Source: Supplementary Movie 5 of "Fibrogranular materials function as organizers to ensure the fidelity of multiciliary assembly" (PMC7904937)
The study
The authors use cultured mouse ependymal cells (from newborn brain) and tracheal cells, which grow many motile cilia. They deplete Pcm1, a protein of the fibrogranular materials (arrays of electron-dense granules in these cells), by RNAi and examine the cells and their cilia.

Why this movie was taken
It is the add-back experiment for the siRNA. Both panels are living ependymal cells treated with Pcm1 siRNA (Pcm-i1) and imaged at day 10. Left: adenovirus expressing Centrin1-GFP (negative control; Centrin is a centriole marker). Right: adenovirus expressing siRNA-insensitive GFP-Pcm1. The first frame is GFP fluorescence (green), with arrowheads on GFP-positive multiciliated cells; unmarked cells may not express the construct. The following frames are high-speed bright-field (DIC) images of the same fields, 7 ms apart, with a printed clock to 343 ms, played at 10 frames per second. Trajectories of four trackable cilia are drawn on one cell per panel for the first 77 ms. Scale bar 5 µm.

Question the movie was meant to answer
How do the cilia of GFP-positive cells move in each panel, and does the movement differ between the two expressed proteins?

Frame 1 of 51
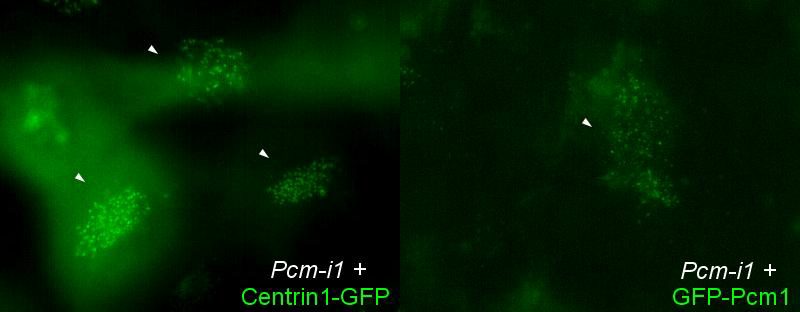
These are ependymal cells, the multiciliated epithelium that lines the brain ventricles. Each cell builds dozens of centrioles, docks them at its apical surface as basal bodies, and grows a motile cilium from each. Axonemal dyneins bend these cilia, and in normal ependyma they sweep back and forth in a shared plane to move cerebrospinal fluid. Pcm1 scaffolds the granules of the fibrogranular material, which probably help supply or sort proteins for basal bodies and cilia. The experiment asks whether returning siRNA-resistant Pcm1 to depleted cells changes how their cilia beat, with Centrin1-GFP controlling for virus and overexpression.

In the control, three marked cells each carry a tight patch of many Centrin1-GFP puncta, most simply read as basal bodies. These cells have therefore amplified their centrioles despite the Pcm1 siRNA, so any beating defect would not come from a wholesale lack of basal bodies. The haze filling some cell bodies is probably excess soluble Centrin1-GFP. In the add-back cell, GFP-Pcm1 forms fine granules over a broader, looser area, as expected if it has re-entered granular assemblies; these puncta mark Pcm1, not basal bodies. Neither knockdown depth nor ciliary motion can be judged from this still image.

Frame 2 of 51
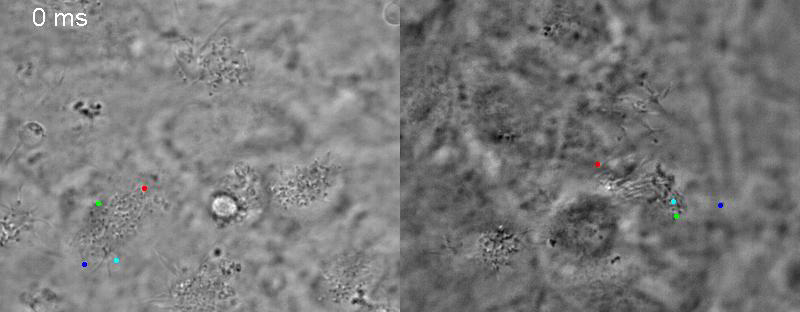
The view now switches from the GFP reporters to the cilia themselves, at the start of the high-speed sequence, so nothing can yet be said about beating. In the control, the Centrin1-GFP patches coincide with dense stippled ciliary fields, which supports reading those puncta as basal bodies. Most of these cilia are probably seen nearly end-on, while a few thin shafts splay from the edges, so the Pcm1 siRNA has not abolished cilium formation here.

In the add-back field, many cilia at the lower end of the GFP-Pcm1 area lie side by side as near-parallel shafts, whereas those at its upper end splay in several directions. The parallel group may share a beat plane and be caught at a similar phase, but tilt or focus could give the same look. The dots mark starting points for four tracked cilia per panel; their paths must show whether the cilia sweep or rotate.

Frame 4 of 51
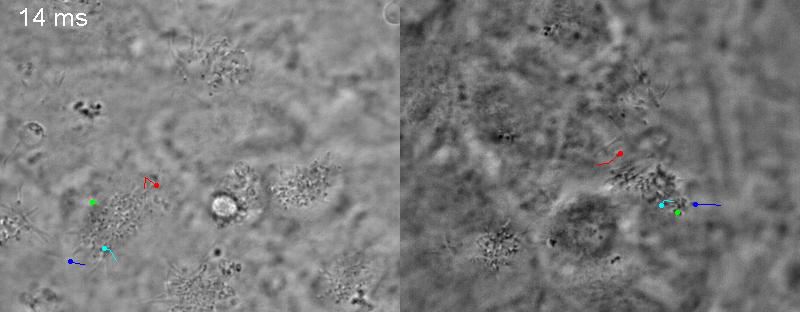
The cilia are beating in both tracked cells: dynein-driven bending carries most tracked points measurably within 14 ms, so Pcm1 depletion has not paralysed the cilia of the tracked control cell. There, two tracked cilia advance in short or curving paths, one hardly moves before edging outward, and one turns sharply between the two steps. The third marked control cell, beside the round refractile body, behaves differently: its stippled ciliary patch does not change, so its cilia may be immotile, though 14 ms is short.

In the GFP-Pcm1 cell, the longest path is nearly straight and speeds up in its second step, and another lengthens along a shallow arc. Two other cilia there move less, one of them bending its course, perhaps near a stroke reversal. The cell's near-parallel shafts also give way together to shorter, dot-like profiles, probably as neighbouring cilia swing through upright. This favours a shared phase over static tilt. The two longest tracks run in roughly opposite directions, so the whole patch is not in one phase. Ependymal beats usually last several tens of milliseconds, so these fragments cannot yet distinguish sweeping from rotation.

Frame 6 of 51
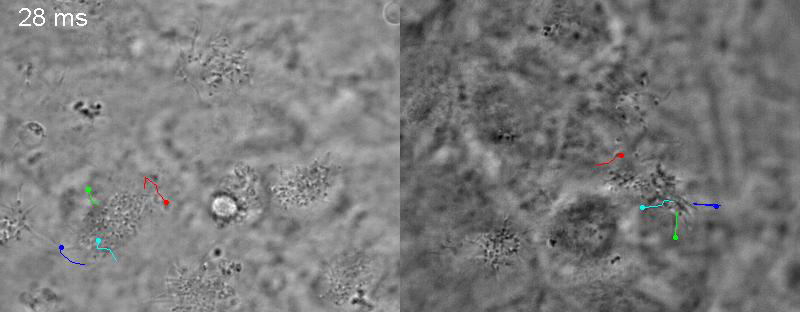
The two cells begin to separate by stroke shape. In the GFP-Pcm1 cell, one cilium nearly halts by 21 ms, then swings back almost along its outgoing line by 28 ms. This is the reversal expected of planar beating, when dyneins on the opposite side of the axoneme take over. Two neighbours accelerate in fairly straight paths, while the fourth lingers near the end of its stroke. Adjacent shafts lie over in parallel at 21 ms and shorten to dots by 28 ms, so many cilia tilt together, although the tracked ones differ in phase and direction.

In the control, the tracked cilia bend instead of retracing. One path turns from outward to along the patch edge, another rounds a corner and descends, and these turn in the same sense. A third zigzags and the fourth drifts with little curvature. This suggests rotational beating after Pcm1 depletion, but no path has closed into a loop yet. In other ependymal cells, losing the axonemal central pair turns a planar beat into a rotatory one (PMC8490363), so a central-pair fault is one possible cause; nothing here reports it.

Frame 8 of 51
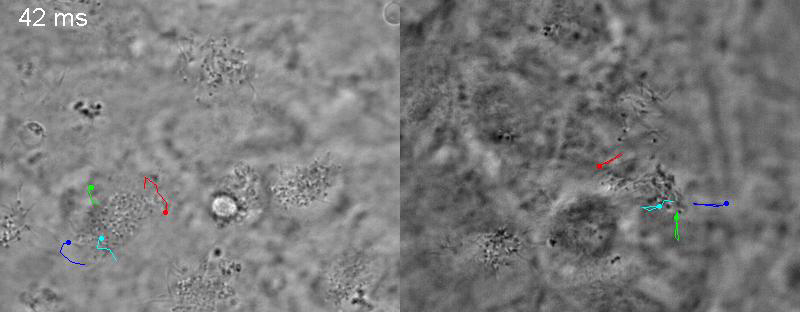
The GFP-Pcm1 cilia are completing back-and-forth strokes. Three cilia that were outbound or lingering at 28 ms have now reversed. One returns nearly to its start, most of the way in one 7 ms step. A second pauses at its turning point until 35 ms, then snaps back, and a third returns more gradually just beside its outgoing line. The cilium that reversed earlier keeps to the same line, slowing as it passes its starting point. Narrow, retraced paths fit planar beating, with opposing dynein sets alternating. The patch is not synchronous: some shafts shorten to dots as a group farther up lies over.

In the control, all four tracked cilia now curve clockwise as viewed, including the two whose course was unclear. One hooks around through about a half-turn, while the others move little as they turn. None retraces its path, which strengthens the case for rotation, though no loop has closed. A central-pair defect remains a guess, since DIC cannot resolve axonemal structure.

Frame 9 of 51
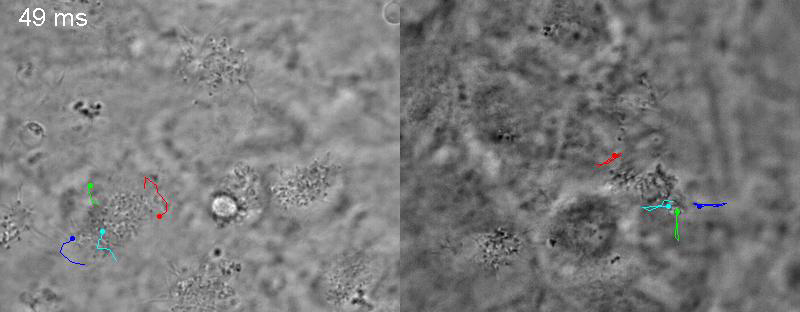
The GFP-Pcm1 cilia are now repeating their strokes. Two of them, each at the end of a stroke at 42 ms, reverse for a second time and cover most of their sweep in one 7 ms step, staying on nearly the same lines. Their turning points fall about 20 ms apart, suggesting a rough cycle near 40 ms, which is fast but plausible for ependymal cilia. The other two slow as they near the end of their return strokes. This slow-turn, fast-swing pattern fits opposing dynein sets switching at each reversal. In the upper group, the long shafts seen lying over at 42 ms give way to shorter profiles, so untracked neighbours are moving too.

In the control, three cilia continue clockwise in short, steady steps. The one descending the patch edge now turns back beneath the patch, and two others curve upward and back toward their starting side. The fourth barely moves. The arcs are opening into loops rather than retracing, but none has closed.

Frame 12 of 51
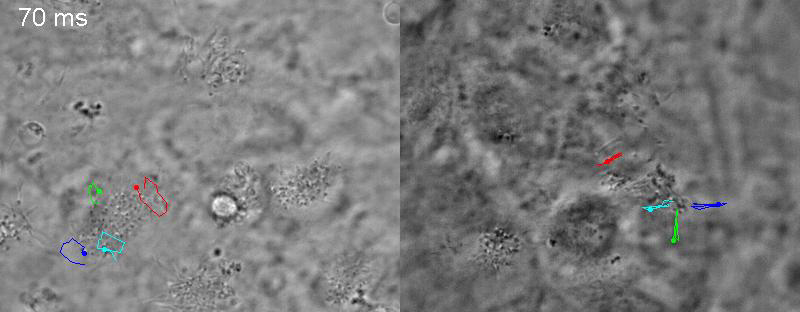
The control's cilia now come close to showing rotation directly. All four have gone on clockwise, but by different amounts: by 70 ms one has crossed its own path and begun another turn, two lie close to their starting points, and the slowest, which hardly moved from 35 to 56 ms, is about two thirds of the way round. Three of them make their longest step together between 49 and 56 ms, along the side of the loop nearest the patch, so the rotation is uneven in speed. The fastest takes about 65 ms per turn and the others need longer.

In the GFP-Pcm1 cell, all four cilia have reversed again and stay on narrow lines. Two wait near the patch until 56 ms, then swing outward mostly in one or two steps. Their cycles take about 35-50 ms, shorter than the control's turns. Shafts beside the patch lie over in parallel at 56 ms and shorten by 63 ms, so untracked neighbours tilt together too.

Returned Pcm1 thus accompanies planar beating, arguing against an siRNA off-target effect, though only one cell per panel is tracked. In other work, Pcm1 depletion lengthens the foundation, marked by Cep131 and centrin, that holds the central pair (PMC11781205); that this causes the rotation here is a guess.

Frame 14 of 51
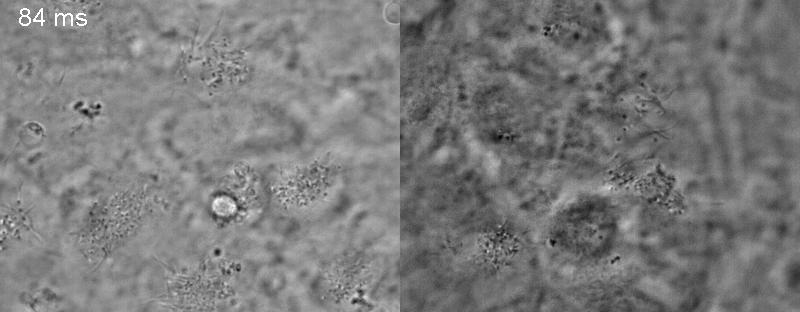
The Pcm1-depleted control cilia are finishing their first turn, and two enter a second. By 77 ms the fastest is about a third of the way into its second circuit, and the one that swept the widest loop has closed it and heads back along the top of its first path. The other two are still short of a full turn, which puts one revolution at roughly 65-90 ms. All four turn clockwise without retracing, so a single bent or distorted planar stroke is unlikely. By contrast, the third marked control cell has kept the same stippled pattern since 0 ms, so its cilia appear immotile; depleted cells therefore do not all behave alike.

The GFP-Pcm1 cilia still keep to their lines. One has left its outer turning point and covers nearly half of its return by 77 ms, another creeps near its outer end, and the remaining two are still moving away from the patch. Their phases differ although each beats in a plane. Within the patch, many untracked cilia lie over in parallel at 77 ms and shorten to dots by 84 ms, so planar beating probably extends beyond the four tracked cilia.

Tracking ends here, so stroke shape can no longer be read directly from 84 ms on.

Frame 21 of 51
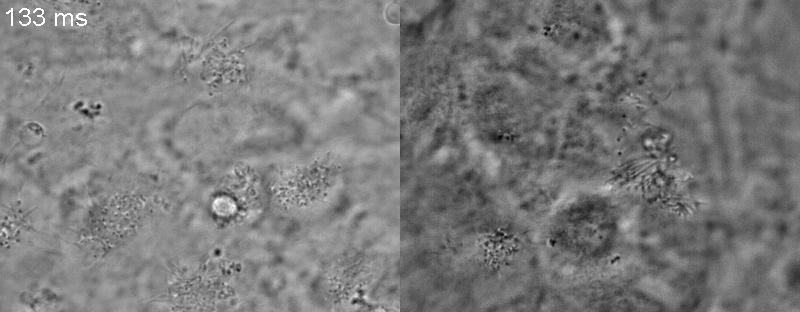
The GFP-Pcm1 cell now shows a regular, shared beat with two opposite leans. Shafts on one flank of its patch lie over in parallel at 91-98 ms, shorten to dots by 105 ms, lie flatter at the opposite angle at 112 ms, shorten again by 119 ms, then lie over as before at 126-133 ms. The short profiles are probably cilia swinging through upright, as expected when opposing dynein sets alternate. A refractile clump beside them, probably bunched cilia or something they carry, is sharp at 91-98 and 133 ms and blurred nearer the patch at 112 ms. The posture repeats about every 35 ms, or 28 beats per second. The splayed group farther up swings to the opposite side by 98-105 ms and is back by 119 ms. Such coordination probably depends on aligned beat planes and fluid coupling between neighbours.

The marked control cells differ from one another. The tracked cell's patch keeps changing in fine detail without a comparable collective tilt, and 49 ms is shorter than one of its turns. In the uppermost cell, free shafts change direction and curvature, so its cilia are motile. The third cell's patch stays unchanged, as expected if its cilia do not beat.

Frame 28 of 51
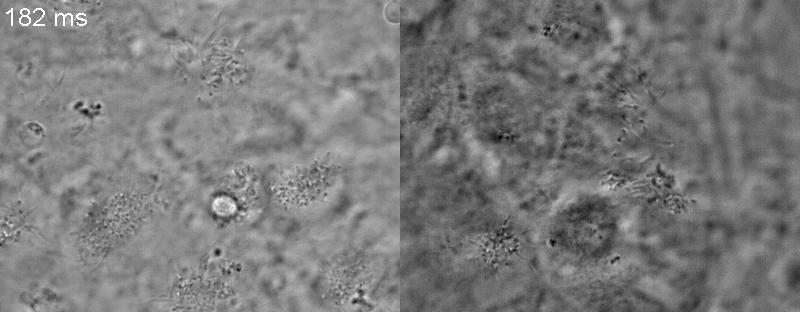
The GFP-Pcm1 cell keeps alternating between its two leans. Its flank cilia lie over in parallel at 133 ms, shorten by 140 ms, and lie flatter at the opposite angle at 147-154 ms. They are back in the first posture at 168 ms, still partly hold it at 175 ms, and begin the opposite lean at 182 ms. The cycle is therefore about 35 ms, with a few milliseconds of variation in when the cilia leave each end. The refractile clump keeps step, sharp at 133 and 168 ms, faint at 175 ms and blurred nearer the patch at 154 ms, so it is probably carried by these cilia. This fits steady alternation between opposing dynein sets.

The tracked control cell repeats too, but more slowly. Its patch at 161-182 ms resembles the one at 84-105 ms, and a long shaft at its inner end lies out at both 98 and 175 ms. A 77 ms repeat matches the turning time of the tracked cilia, so many untracked cilia in this cell probably keep rotating at that pace, although their paths are not visible. The uppermost cell's free shafts do not resume their 133 ms arrangement at 168 ms, so it is not on a 35 ms cycle. The third marked cell still shows no motion.

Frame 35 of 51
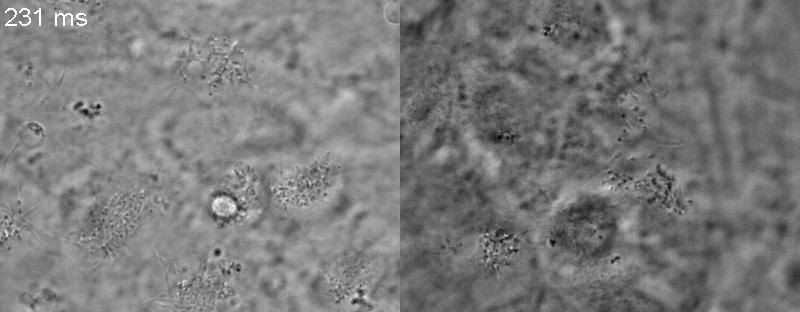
The GFP-Pcm1 cell keeps its beat through this interval. Its flank cilia lie over in parallel at 203-210 ms with the refractile clump sharp beside them, just as at 133 and 168 ms. The opposite lean is clearest at 189 and 224 ms, when the shafts lie flatter and the clump is blurred nearer the patch, and the cilia are short again at 196 and 231 ms. The clump's back-and-forth shift supports its being carried by these cilia. Such repeats fit planar dynein switching.

In the same field, a separate ciliated cell is splayed from 182 to about 210 ms but compact at 217-231 ms, so it does not share this rhythm. It may lack GFP-Pcm1, but DIC cannot show this.

The control cells keep their own pace. The uppermost cell loses its long, one-sided shafts by 231 ms as they shorten to dots. Its arrangements so far tend to recur after about 50-55 ms rather than 35 ms, so it beats more slowly than the GFP-Pcm1 cell, but this timing cannot tell rotation from sweeping. The tracked cell continues its slower 77 ms repeat, and the third marked cell stays still.

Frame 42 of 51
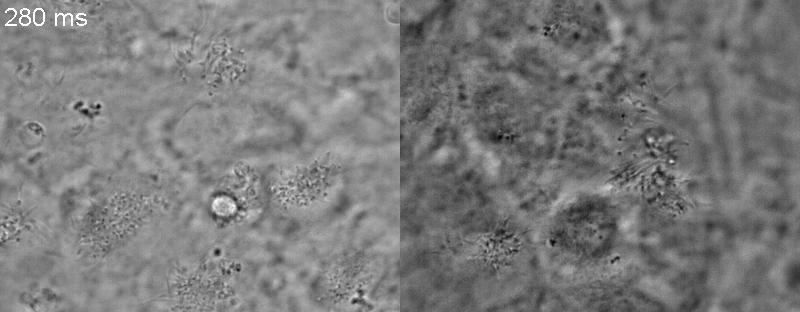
The GFP-Pcm1 cell completes another full back-and-forth beat, with its flank cilia lying over in parallel at 245 ms, flattened toward the opposite lean at 259-266 ms, and back in the first posture at 280 ms. The refractile clump goes with them, sharp at 245 and 280 ms and blurred nearer the patch at 259 ms. Counting from 133 ms, the cycle averages about 37 ms, or 27 beats per second, with single beats a frame early or late; such small drift is expected of dynein switching, which has no external clock. The group farther up extends its shafts at 245 ms and again at 280-287 ms, so it beats at nearly, but perhaps not exactly, the same rate.

The separate ciliated cell in that field stays compact to 245 ms and is splayed at 266-280 ms, so it cycles more slowly.

In the control, the uppermost cell's free shafts reappear along its upper edge by 259 ms and change direction up to 280 ms. The tracked cell's patch still largely repeats what it showed 77 ms earlier, as expected of continued slow rotation. The third marked cell's stippling remains unchanged, which is the clearest sign that it is immotile rather than beating out of phase.

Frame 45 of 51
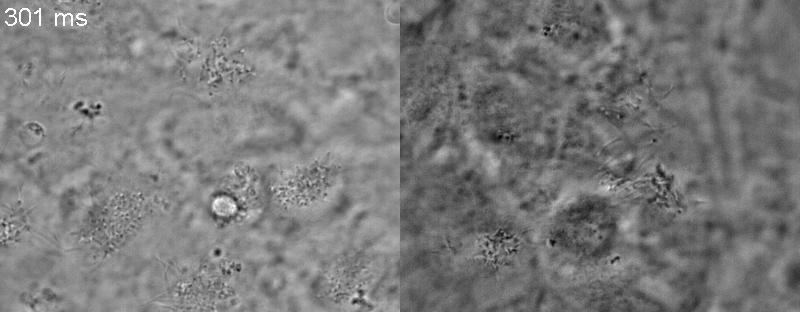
The GFP-Pcm1 cilia make one fast swing and then turn slowly. Flank shafts that lay over in parallel at 280 ms shorten to dots by 287 ms, reach the flatter opposite lean by 294 ms and still hold it at 301 ms. Most of the travel therefore takes 7-14 ms, followed by a dwell while opposing dynein sets probably switch. The refractile material disappears from its sharp outer position in the first step and is blurred nearer the patch by 294-301 ms, so it still follows this beat. The group farther up also changes sides, as expected of sweeping.

The separate cell in that field goes from splayed at 280 ms to more compact by 301 ms. Its last two splayed phases, around 196 and 273 ms, suggest a cycle near 80 ms, close to that of the tracked control cell, though this is a rough guess.

In the control, the uppermost cell's long shafts shorten while free shafts become clearer at the edge of the lowermost cell, which was not marked as GFP-positive. Both cells are therefore motile, but their stroke shape cannot be read. The third marked cell, in contrast, still does not move.

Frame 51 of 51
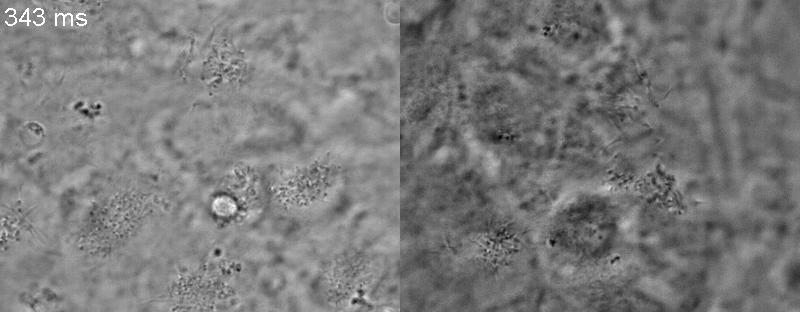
The GFP-Pcm1 cell completes one more coordinated beat before the movie ends. Its flank cilia leave the flatter lean of 301 ms, shorten as they swing through upright at 308 ms and lie over in parallel at 315 ms, with the clump again at its outer position. They still lean that way at 322 ms, snap to the flatter opposite lean by 329 ms and hold it to 336 ms, and are short again at 343 ms. A brief dwell at each end with a fast swing between fits opposing dynein sets switching in turn, and the outer posture still comes about every 37 ms. The swings take one or two frames each way, so 7 ms sampling is too coarse to tell effective from recovery stroke.

In the control, the uppermost cell's shafts lengthen and bend to one side around 329 ms, and the lowermost cell's free shafts recede. Neither shows a swing like that of the GFP-Pcm1 flank. The third marked cell ends with the stippled pattern it had at 0 ms, so its cilia stayed still throughout.

Overall, tracking shows slow rotation in one Pcm1-depleted cell and fast planar beating with returned Pcm1, and another depleted cell is immotile. The axonemal cause remains unseen.

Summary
Ependymal cells dock many basal bodies at their apical surface, and dyneins bend the cilium that grows from each. Pcm1 scaffolds fibrogranular material, which probably helps supply or sort proteins for these structures. In frame 1, control cells carry dense Centrin1-GFP puncta matching the ciliary patches later seen in DIC, so Pcm1 siRNA did not abolish basal-body amplification or ciliation here. GFP-Pcm1 forms fine granules in the add-back cell.

Cilia in both tracked cells are moving by 14 ms. In the control, all four tracked cilia turn clockwise as viewed; by 77 ms two have completed a turn and begun another, and two are most of the way round. That cell's patch then repeats about every 77 ms through most of the remaining record. A second marked control cell beats with a cycle near 53 ms and unknown stroke shape, and the third shows no ciliary movement from 0 to 343 ms. In the GFP-Pcm1 cell, tracked cilia reverse along narrow lines from 28 ms, with cycles of about 35-50 ms. After tracking ends, its flank cilia keep swinging between two leans about every 37 ms to 343 ms.

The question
The movement differs: tracked control cilia with Centrin1-GFP rotate, at roughly 65-90 ms per turn, whereas tracked cilia with siRNA-insensitive GFP-Pcm1 sweep back and forth about twice as fast. Frames 6-13 show the tracked paths, and frames 14-51 support a 77 ms repeat in the control cell and a shared 37 ms beat in the GFP-Pcm1 cell. GFP-positive control cells are not uniform, since one of the three is immotile. The paper's Supplementary Movie 3 shows the same classes: planar paths with control siRNA, clockwise loops with Pcm-i1 and motionless tracked cilia with Pcm-i2. The contrast supports rescue by Pcm1 and argues against an off-target siRNA effect, but only one add-back cell is seen and tracks last 77 ms. Speed alone is a weak readout, because the control-siRNA cell in Movie 3 cycles in about 51 ms, close to the second control cell here. Neither knockdown depth nor axonemal cause is visible.

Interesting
The depleted control cells show rotation in one cell and paralysis in another. In other work, Pcm1 depletion lengthens the Cep131- and centrin-marked foundation of the central pair, and losing that foundation with Cep131 leaves some cilia paralysed (PMC11781205), while losing the central pair itself gives rotation (PMC8490363). Differing central-pair damage could therefore give both outcomes. I am confident of the two behaviours but not the cause; electron tomography of cells filmed first would test it.

All four tracked control cilia turn in the same sense, as do the tracked Pcm-i1 cilia in Movie 3. This could reflect the axoneme's built-in chirality. Confidence in the shared direction is high; tracking more cells would show whether it is a rule.

A separate ciliated cell in the add-back field, without clear GFP signal in frame 1, alternates between splayed and compact about every 80 ms, like the tracked control cell. It may be an unrescued neighbour, implying that Pcm1 acts within each cell. Confidence is low; tracking its cilia and then staining for Pcm1 would test this.

GFP-Pcm1 flank cilia tilt together although tracked cilia differ in phase and direction. Rescue may permit local coordination through aligned basal bodies or fluid coupling. The group swing is clear, its mechanism is not; mapping basal-foot orientation and raising medium viscosity could separate these.

